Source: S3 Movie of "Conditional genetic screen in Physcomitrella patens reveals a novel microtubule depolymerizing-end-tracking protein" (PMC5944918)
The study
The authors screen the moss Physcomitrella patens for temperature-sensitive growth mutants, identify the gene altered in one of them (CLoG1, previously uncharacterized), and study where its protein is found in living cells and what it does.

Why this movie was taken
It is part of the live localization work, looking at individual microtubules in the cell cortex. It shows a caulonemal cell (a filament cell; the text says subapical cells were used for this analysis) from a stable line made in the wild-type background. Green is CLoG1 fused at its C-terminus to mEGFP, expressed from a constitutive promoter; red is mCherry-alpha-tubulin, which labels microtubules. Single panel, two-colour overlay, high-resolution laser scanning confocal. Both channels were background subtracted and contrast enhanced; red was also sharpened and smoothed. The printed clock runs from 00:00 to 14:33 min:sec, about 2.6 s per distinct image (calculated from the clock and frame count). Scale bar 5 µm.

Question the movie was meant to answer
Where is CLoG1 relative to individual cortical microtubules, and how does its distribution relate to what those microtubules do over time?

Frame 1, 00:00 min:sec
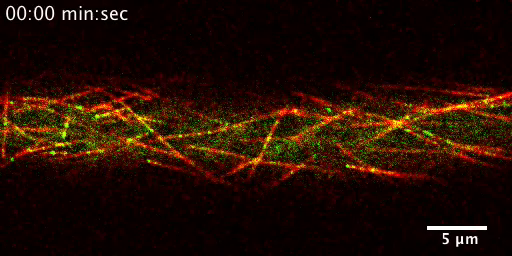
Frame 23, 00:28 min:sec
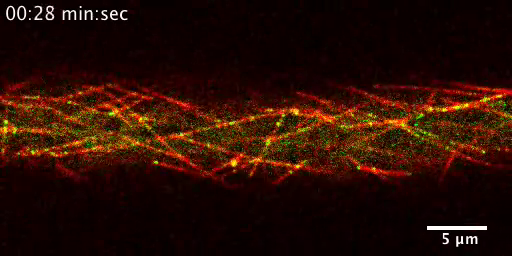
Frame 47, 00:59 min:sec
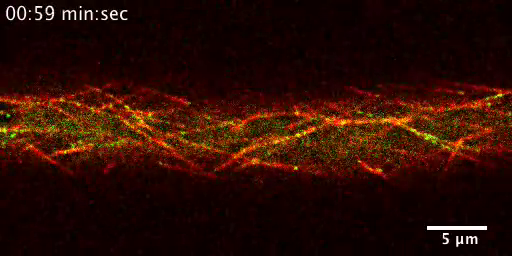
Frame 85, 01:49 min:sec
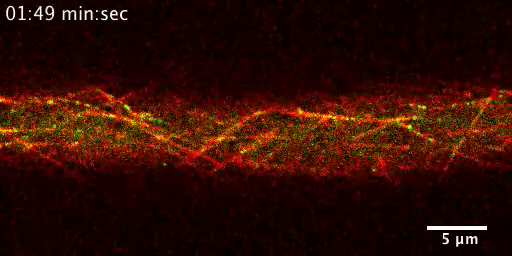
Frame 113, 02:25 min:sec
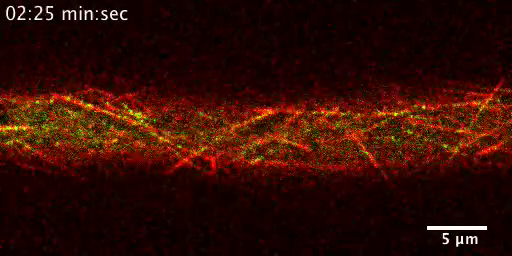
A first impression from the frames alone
CLoG1 travels with shortening microtubule ends and forms no lasting cap on growing ones. Seen: compact CLoG1 spots sit at visible ends and move inward as tubulin is lost, on several separate polymers throughout the movie. The lower-edge spot is still bright at 01:12, when its polymer is very faint. Growing ends, such as those at 02:15-02:25 and 04:14-04:40, are tubulin-rich without a lasting spot. Known: most described plus-end trackers (EB1 family) follow growth, and far fewer proteins follow depolymerizing ends. Inference: CLoG1 recognizes something specific to a disassembling end (curled protofilaments, exposed GDP-tubulin), or is swept up by it. This is the movie's strongest answer to the localization question.

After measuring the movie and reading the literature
CLoG1 dots ride on shrinking microtubule ends
In this one moss cell, dots of the CLoG1 protein move inward on all six hand-picked shrinking microtubule ends we followed, and on three growing ends we saw no dot that clearly rode the tip; this is the published main result of the paper the movie comes from.

What could not be tested comes first. No free-GFP control, endogenous tag, third marker or purified-protein assay is available, so the cause of the pattern is untested. The five companion movies opened are crops of this same recording (green match r 0.85-0.96). My sample is therefore one cell, and the ends were hand-picked.

Within that cell the observation is real. Compact CLoG1 dots move inward with 6 of 6 followed shrinking ends, on five microtubules, as oblique green lines in kymographs. Both ends of the lower-right microtubule carry such a line. Stationary lattice puncta show as vertical lines in the same kymographs, so chance exposure of fixed dots is not the explanation. Drift, channel offset, saturation and repeated frames do not explain it either.

A stricter test located each end from tubulin alone and compared green there with parallel lines. Four of five shrinking ends beat every parallel line, and the fifth (S9) beat 88%, confused by a static spot. The fit failed on the fast right end of the lower-right microtubule, whose spot is visible only from about frame 10, so spots are not always present during shortening.

Growing ends were fewer. None of three showed a line riding the tip by eye. In the strict test two were low (0.00 and 0.26), the second at the dim cell margin. The third, S8, scored 0.87, rising from 37 to 129 as the tip reached a green crossing filament. I therefore hold the growth half at about 0.8.

Some of the reader's details are weaker. At 01:12 tubulin in the lower-right polymer is still clear and a second polymer has joined it. The 02:51-03:12 episode is too crowded to assign.

The paper reports all of this. Its title names the behaviour, its text cites this very movie for the bias, and it says accumulation was never seen on growing microtubules. Figures 7 and 8 plot slow, fast, two-ended and post-catastrophe cases from 46 ends in three cells. Figure 8A left, also S6 Movie, is the lower-right microtubule singled out by the reader. Figure 6 and S7 Fig add spindle-pole bias, and Figure 9 shows slower turnover when CLoG1 is silenced.

Recognition of a disassembling end, or sweeping by it, is inference. End brightness failed to build up during retreat in four of five fitted ends and rose slightly in one, which does not favour sweeping, but bleaching and focus confuse it. The authors propose a kinesin-13 link and concede possible overexpression effects. The nearest other paper opened, on Arabidopsis GPT1/2, describes the opposite: growing-end tracking lost at catastrophe. The finding is correct but already published, so I score it low.

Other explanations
1. Sweeping of lattice-bound CLoG1 by a retreating end (about 0.3). For: puncta are on the lattice and moving spots meet them. Against: end green does not build up with retreat in 4 of 5 fitted ends (213 to 165, 186 to 118, 170 to 155, 153 to 67), but rises slightly in S8 (97 to 116); bleaching and focus confuse this. Not excluded.
2. Stationary lattice puncta exposed by chance (below 0.05). Against: they would give vertical lines, which coexist with the oblique ones. A static spot does confuse S9.
3. Bleed-through, free GFP or display scaling (below 0.05). Against: tubulin-bright growing S9 end is the dimmest of its parallel lines in green. No free-GFP control was available.
4. Overexpression: raised by the authors; could exaggerate binding, does not readily give shrink-versus-growth selectivity. Untested.
5. Transport by a minus-end motor (about 0.05). Against: both ends of one polymer carry inward-moving spots, 1 of 1 two-ended case examined.

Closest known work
PMC5944918 (source, opened): same observation, same movie, same microtubules; nothing observational is left as new. What remains is only the untested mechanism. PMC5288973 (opened at passages): Arabidopsis GPT1/2 mark growing plus ends and leave at catastrophe, the opposite behaviour; it also notes that XMAP215 does not distinguish growing from shrinking plus ends. Not opened, search summaries only: PMC5940359 (multivalent NDC80 tracks shortening microtubules in vitro), PMC5090061 (kinesin-13 MCAK end recognition), PMC10980340 (SPIRAL2 tracks minus ends in plants). No later CLoG1 paper was found.

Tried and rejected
Automatic end detection frame by frame was noisy. Tubulin-only line fits failed for three windows: lower-right right end (f11-39 and f1-11) and lower-left right end, so those scores are void. A first kymograph of the 04:14-04:40 end missed the polymer and was redone; one of the top-right filament near 11:00 was uninterpretable. Companion movies were rejected as independent replicates.

